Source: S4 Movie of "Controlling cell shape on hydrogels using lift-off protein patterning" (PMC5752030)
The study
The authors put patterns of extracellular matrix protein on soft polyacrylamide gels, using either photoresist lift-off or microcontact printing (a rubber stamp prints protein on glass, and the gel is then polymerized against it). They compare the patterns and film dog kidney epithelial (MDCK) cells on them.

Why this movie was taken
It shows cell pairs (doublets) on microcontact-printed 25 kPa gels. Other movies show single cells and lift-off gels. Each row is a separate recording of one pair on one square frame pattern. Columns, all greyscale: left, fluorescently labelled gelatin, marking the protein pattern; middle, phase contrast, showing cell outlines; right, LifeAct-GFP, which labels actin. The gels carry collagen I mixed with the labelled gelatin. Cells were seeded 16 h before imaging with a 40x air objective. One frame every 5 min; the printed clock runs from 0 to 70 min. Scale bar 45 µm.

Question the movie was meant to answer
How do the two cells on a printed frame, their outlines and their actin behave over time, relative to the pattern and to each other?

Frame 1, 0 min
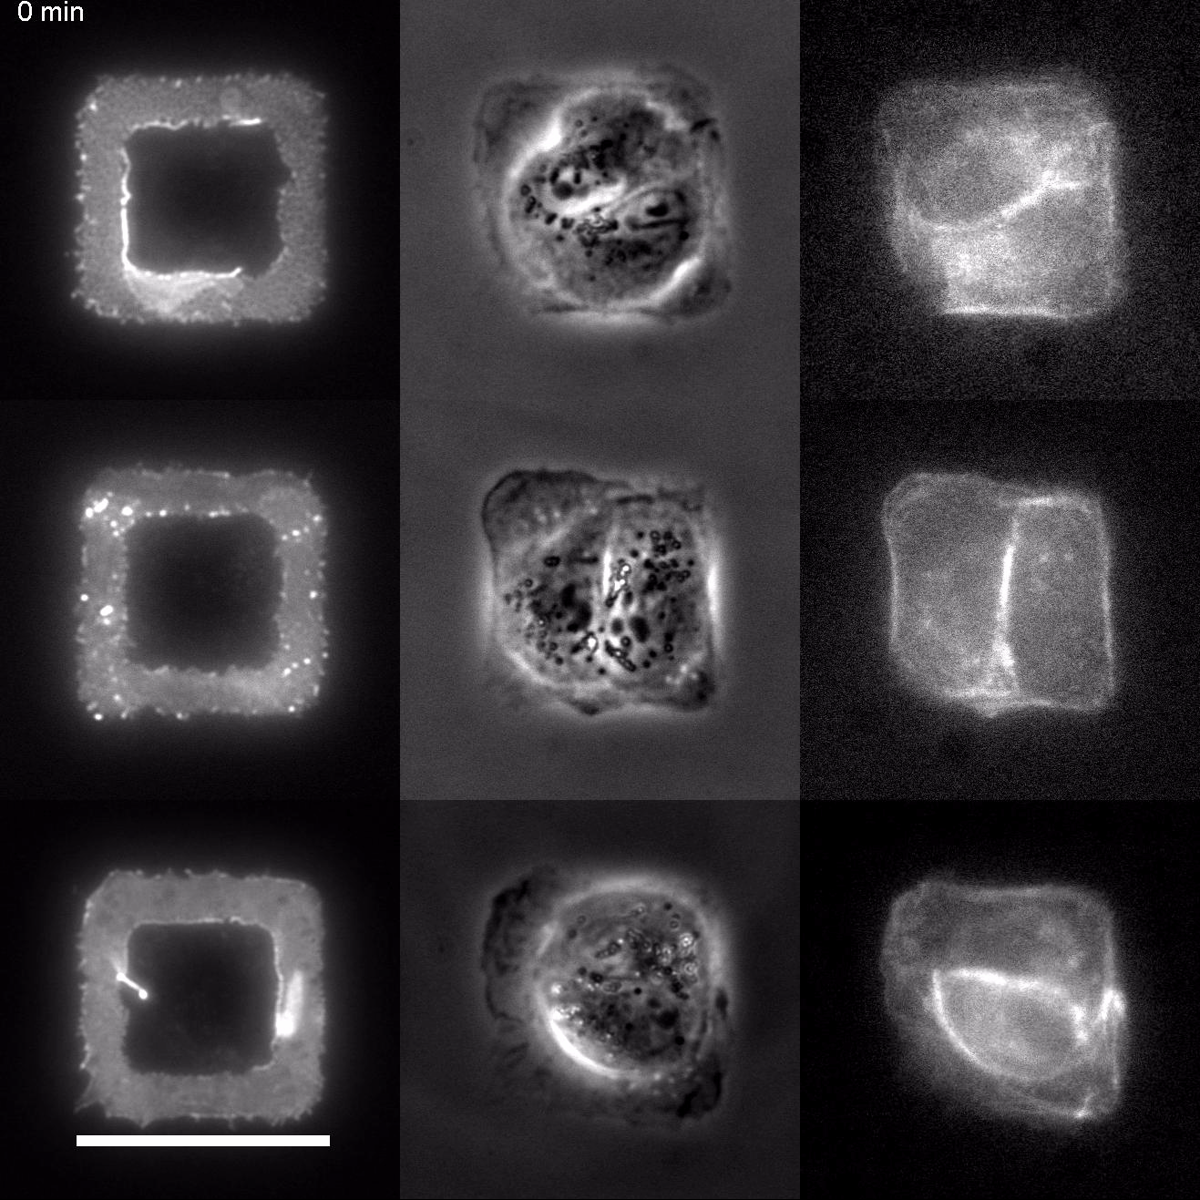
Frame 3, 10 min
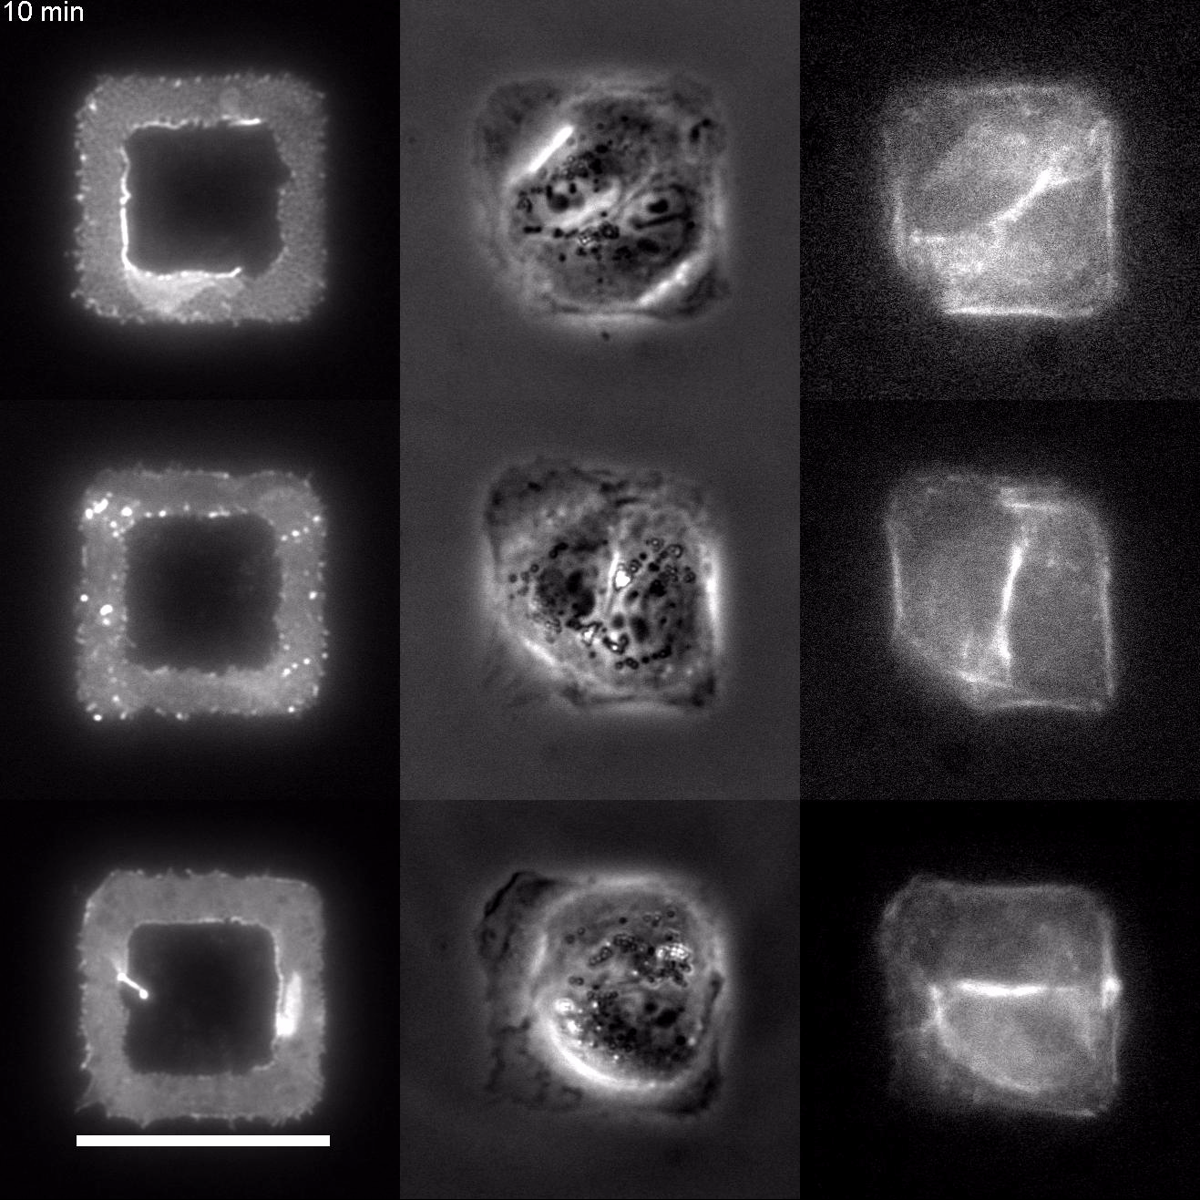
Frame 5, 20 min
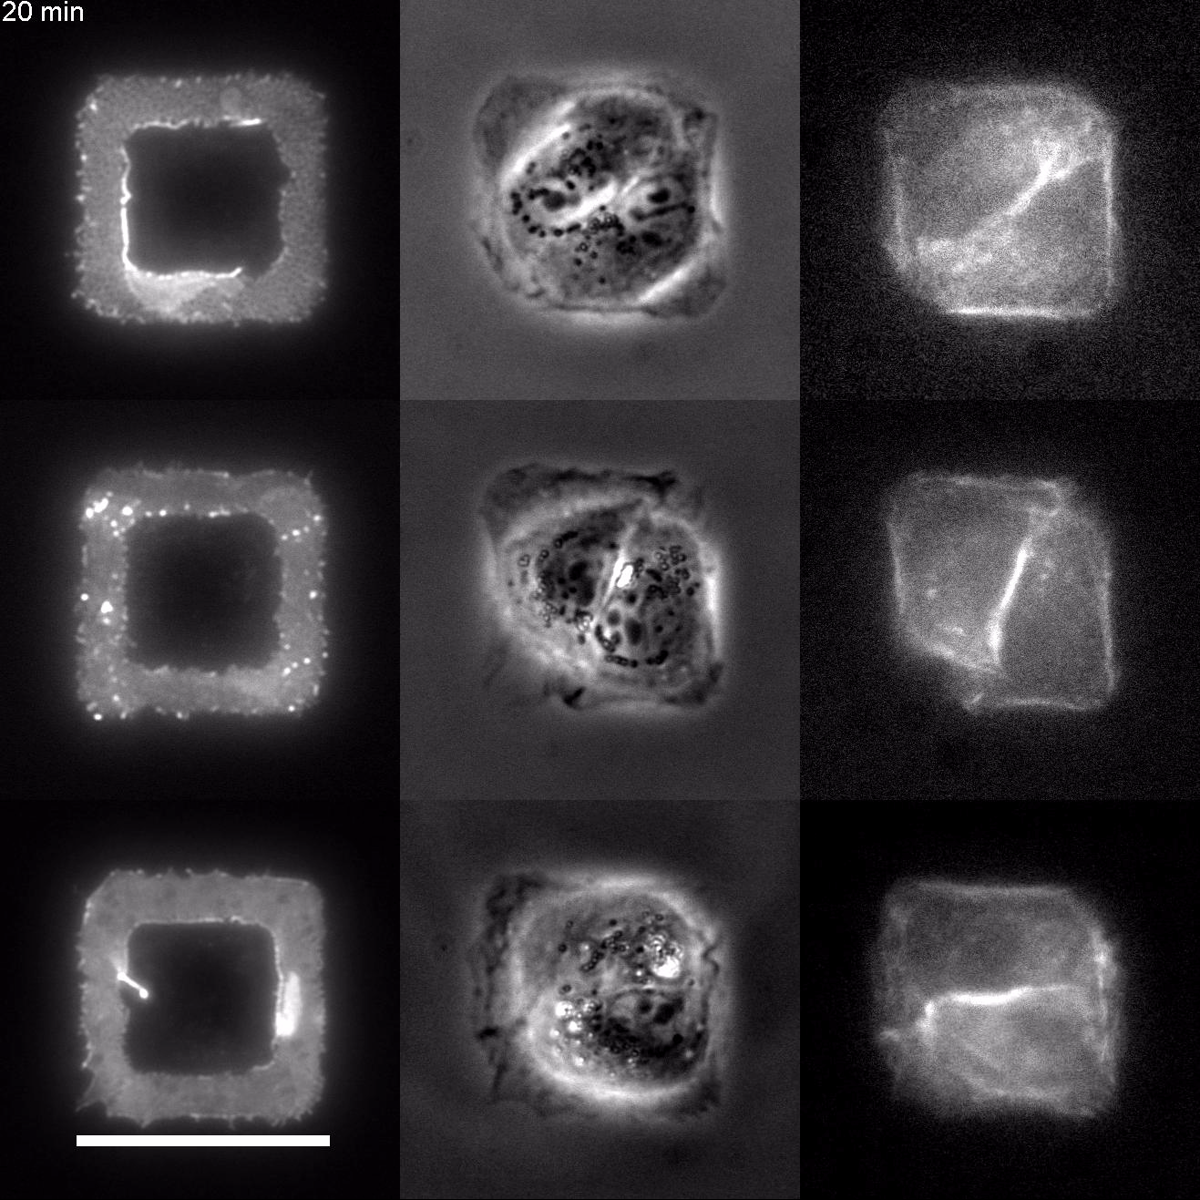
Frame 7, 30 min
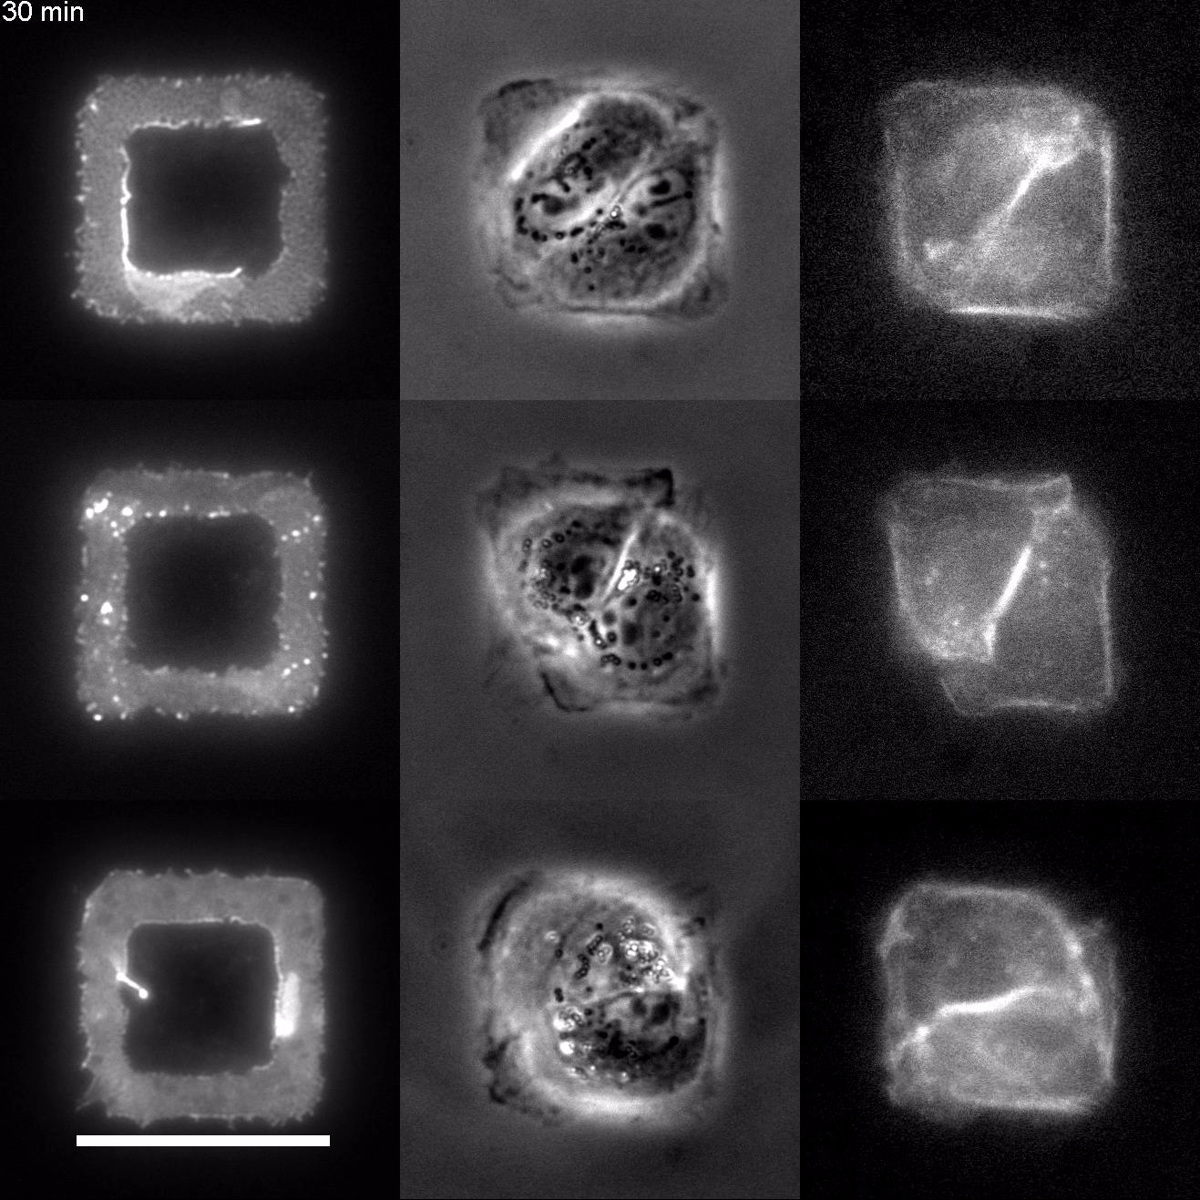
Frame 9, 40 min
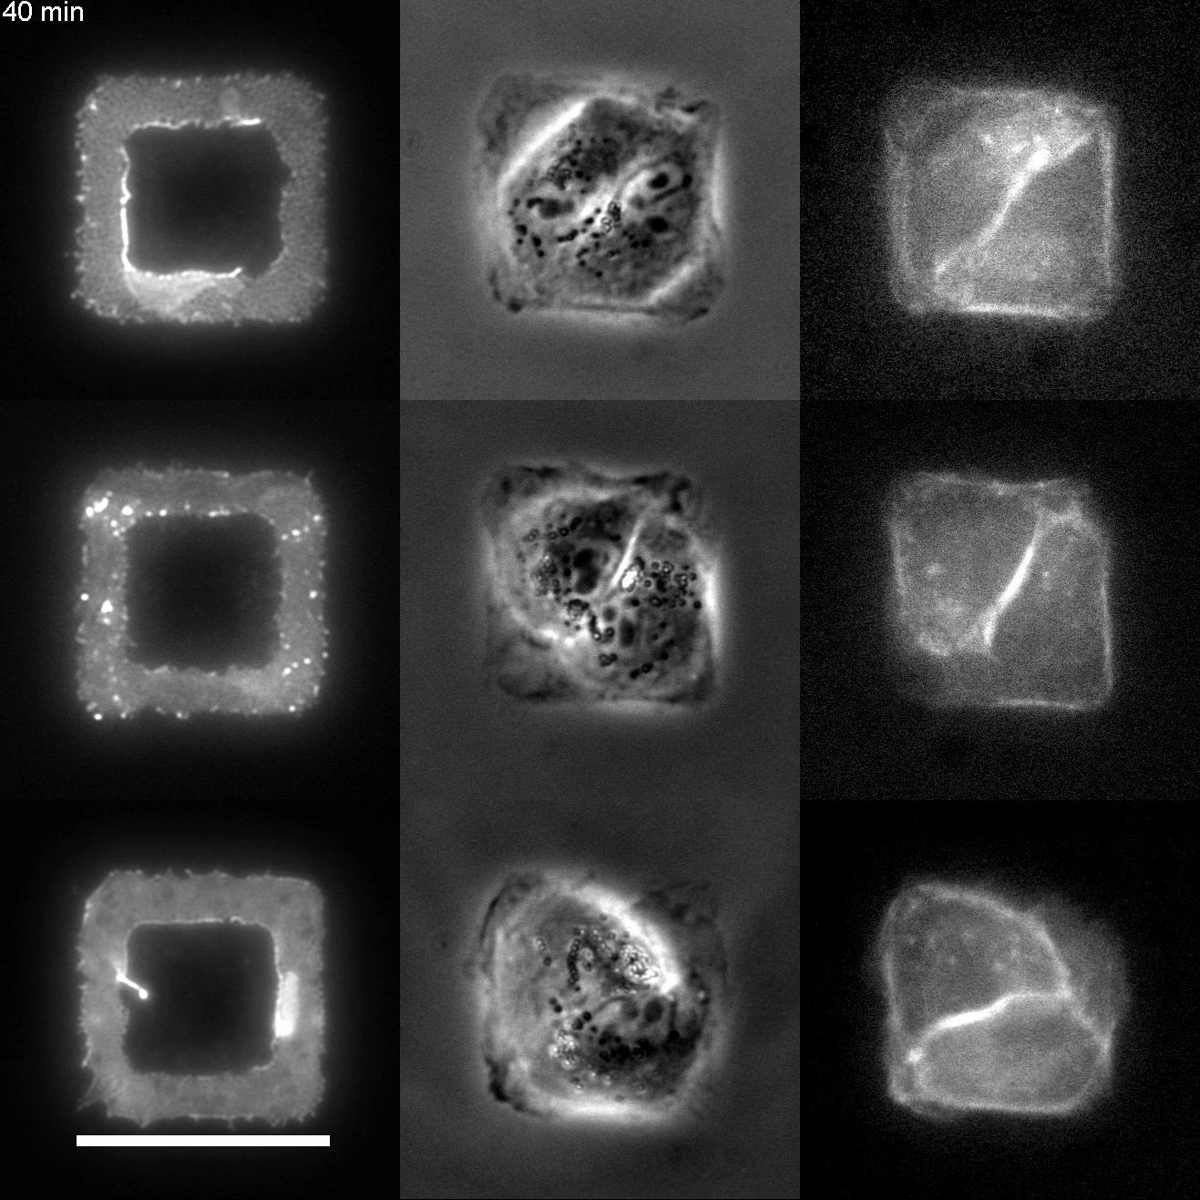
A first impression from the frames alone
Contact ends may be pinned on dense protein aggregates and later slip off. Seen: the lower frame carries two very bright gelatin defects, a hook on the left inner edge and a bar on the right inner edge. By eye, matching positions between panels, the contact's left kink (about 10-20 min) lies near the hook. Its right end, with a bright LifeAct spot at 0-15 min and a vertex at about 30-45 min, lies near the bar. The right end then moves up past the bar, and this pair's turning is fastest late. The LifeAct spot fades while the bar stays, so simple bleed-through is unlikely to explain it all. Inference: locally dense or folded protein could hold one or both cells and delay rotation until release. In the upper pair, the node formed at about 60 min also seems to lie near a bright inner ridge. The notes call the gelatin unchanged but never compare its defects with junction behaviour. Mid-side contact ends could coincide by chance.

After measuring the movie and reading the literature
Cell contact pauses beside one protein defect
In one turning pair of kidney cells, one end of the shared border stayed beside a dense protein streak for about 40 minutes while the other end swept past a second streak without stopping and later paused where there was no streak, so pinning by dense protein is not shown.

The decisive tests, printed dense spots with an adhesion marker and many pairs, cannot be run here. The tests that could be run do not support pinning at both contact ends: one of the two defects held an end, in one pair, once.

Two kidney cells turn around each other on a square protein frame. In the lower recording the frame has two bright gelatin defects, a hook at left and a bar at right. The gelatin is static, channels agree within about 1.6 um and bleed-through is negligible.

The right inner end of the contact stays within 2 um beside the bar for 40 min, then leaves at 0.33 um/min. Turning is slowest during the hold and fastest after it, 0.50 then 1.12 deg/min. These fit a local hold. The left end does not: it passes the hook at a steady 0.21 um/min, then stops for 25 min, within 0.4 um, 4.5-6 um from the hook. The early bright LifeAct spot lies outside the bar and moves away upward.

Clean frames show similar pivots. On lift-off frames two of three pairs turn about one still end (0.5 against 5.6 um; 0.7 against 2.9 um in 25 min), and the most one-sided pivot of all six pairs is the lower pair's defect-free pause. Long dwell alone is weaker evidence, because the clean pair with a 50-60 min dwell turned only 18 deg.

Speed against distance to defects is mixed. One of six ends beats shifted positions on one measuring circle, none on the other. The right end is slower near the bar (0.73 against 3.43 um per 5 min, only 3 far steps), but a third of shifted positions do as well; the left end is faster near the hook. Total turning does not separate frames with and without defects.

Seen: one hold and release beside the bar, and alternating pivots. Untested: whether adhesion, relief or chance caused the hold. I favour coincidence within ordinary uneven turning (about 70%, judged), with a real effect of the bar at about 20%.

The paper reports that doublets rotate and that printed frames are irregular (160 of 416 acceptable at 25 kPa); Figs 1-5 and S2 Fig do not link defects to contacts. The nearest paper opened, PMC9768166, positions contacts with gelatin squares but does not test turning or defects in the passages read. What is left as new is a single event without a cause.

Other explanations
(a) The bar alone holds that end, by adhesion or relief: about 20%. For: static end, release followed by faster turning, slower near the bar, slightly raised actin over the bar at 5 and 30 min (1.18 and 1.21 of ring). Against: the outer bright spot of the same side moves up during 5-20 min; the hook does not hold; shifted positions do equally well in a third of cases. Adhesion and folded-protein relief cannot be told apart.

(b) The inner border or corner geometry slows contact ends regardless of density: about 8% as the full alternative, and compatible with the main reading. For: pauses on clean frames. Against: not tested separately, since the measuring circles follow the border.

(c) Bleed-through or misregistration: about 2%. Against: no bar or hook residue late, static gelatin, agreeing extents. A fixed offset of up to about 1.6 um cannot be excluded and weakens the 1.0 um distance.

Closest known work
PMC5752030 (source, opened): same pairs; reports rotation, no defect analysis.
PMC9768166 (opened; nearest opened): kidney epithelial pairs on gelatin squares with controlled contact position; no turning or protein-defect test in the passages read. Left as new after it: only the single hold beside a defect, cause untested.
Tseng 2012 (PNAS; title seen in a check: matrix organization regulates junction positioning) is the nearest by title; PMC3277177, which I tried from memory for it, is not in the open collection, so its content is untested here.
PMC10511242 (not opened): force propagation in doublets on H patterns.
PMC9943890 (not opened): rotation of freely expanding epithelial colonies.
PMC10259515 (not opened): cell-pair rotation in zebrafish.
Nine searches found no test of dense protein spots holding contact ends; results were often off topic, so coverage is thin.

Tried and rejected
Largest-ridge orientation: jumped on curved contacts; replaced by straight-segment search. Shifted-mask test of actin over the bar: peak near the bar at several times but tens of px wide, not specific. Pooled near/far speeds and p in a check are void: my loop applied the lower frame's distance map to all rows (late binding); only the per-end lines are used. From those lines at R = 66 px the step-weighted means are 0.67 (22 steps, within 3 um) and 0.77 um per 5 min (62 steps), essentially equal, with the far mean raised by 3 fast steps of the right end. At R = 58 px the right end never comes within 3 um of a defect, so that radius cannot test the bar. Circle tracking follows neighbouring actin cables in some pairs (S2 lower pair upper end at R = 72 px); band kymographs are firmer for the lower pair. S3 defects viewed by eye only.

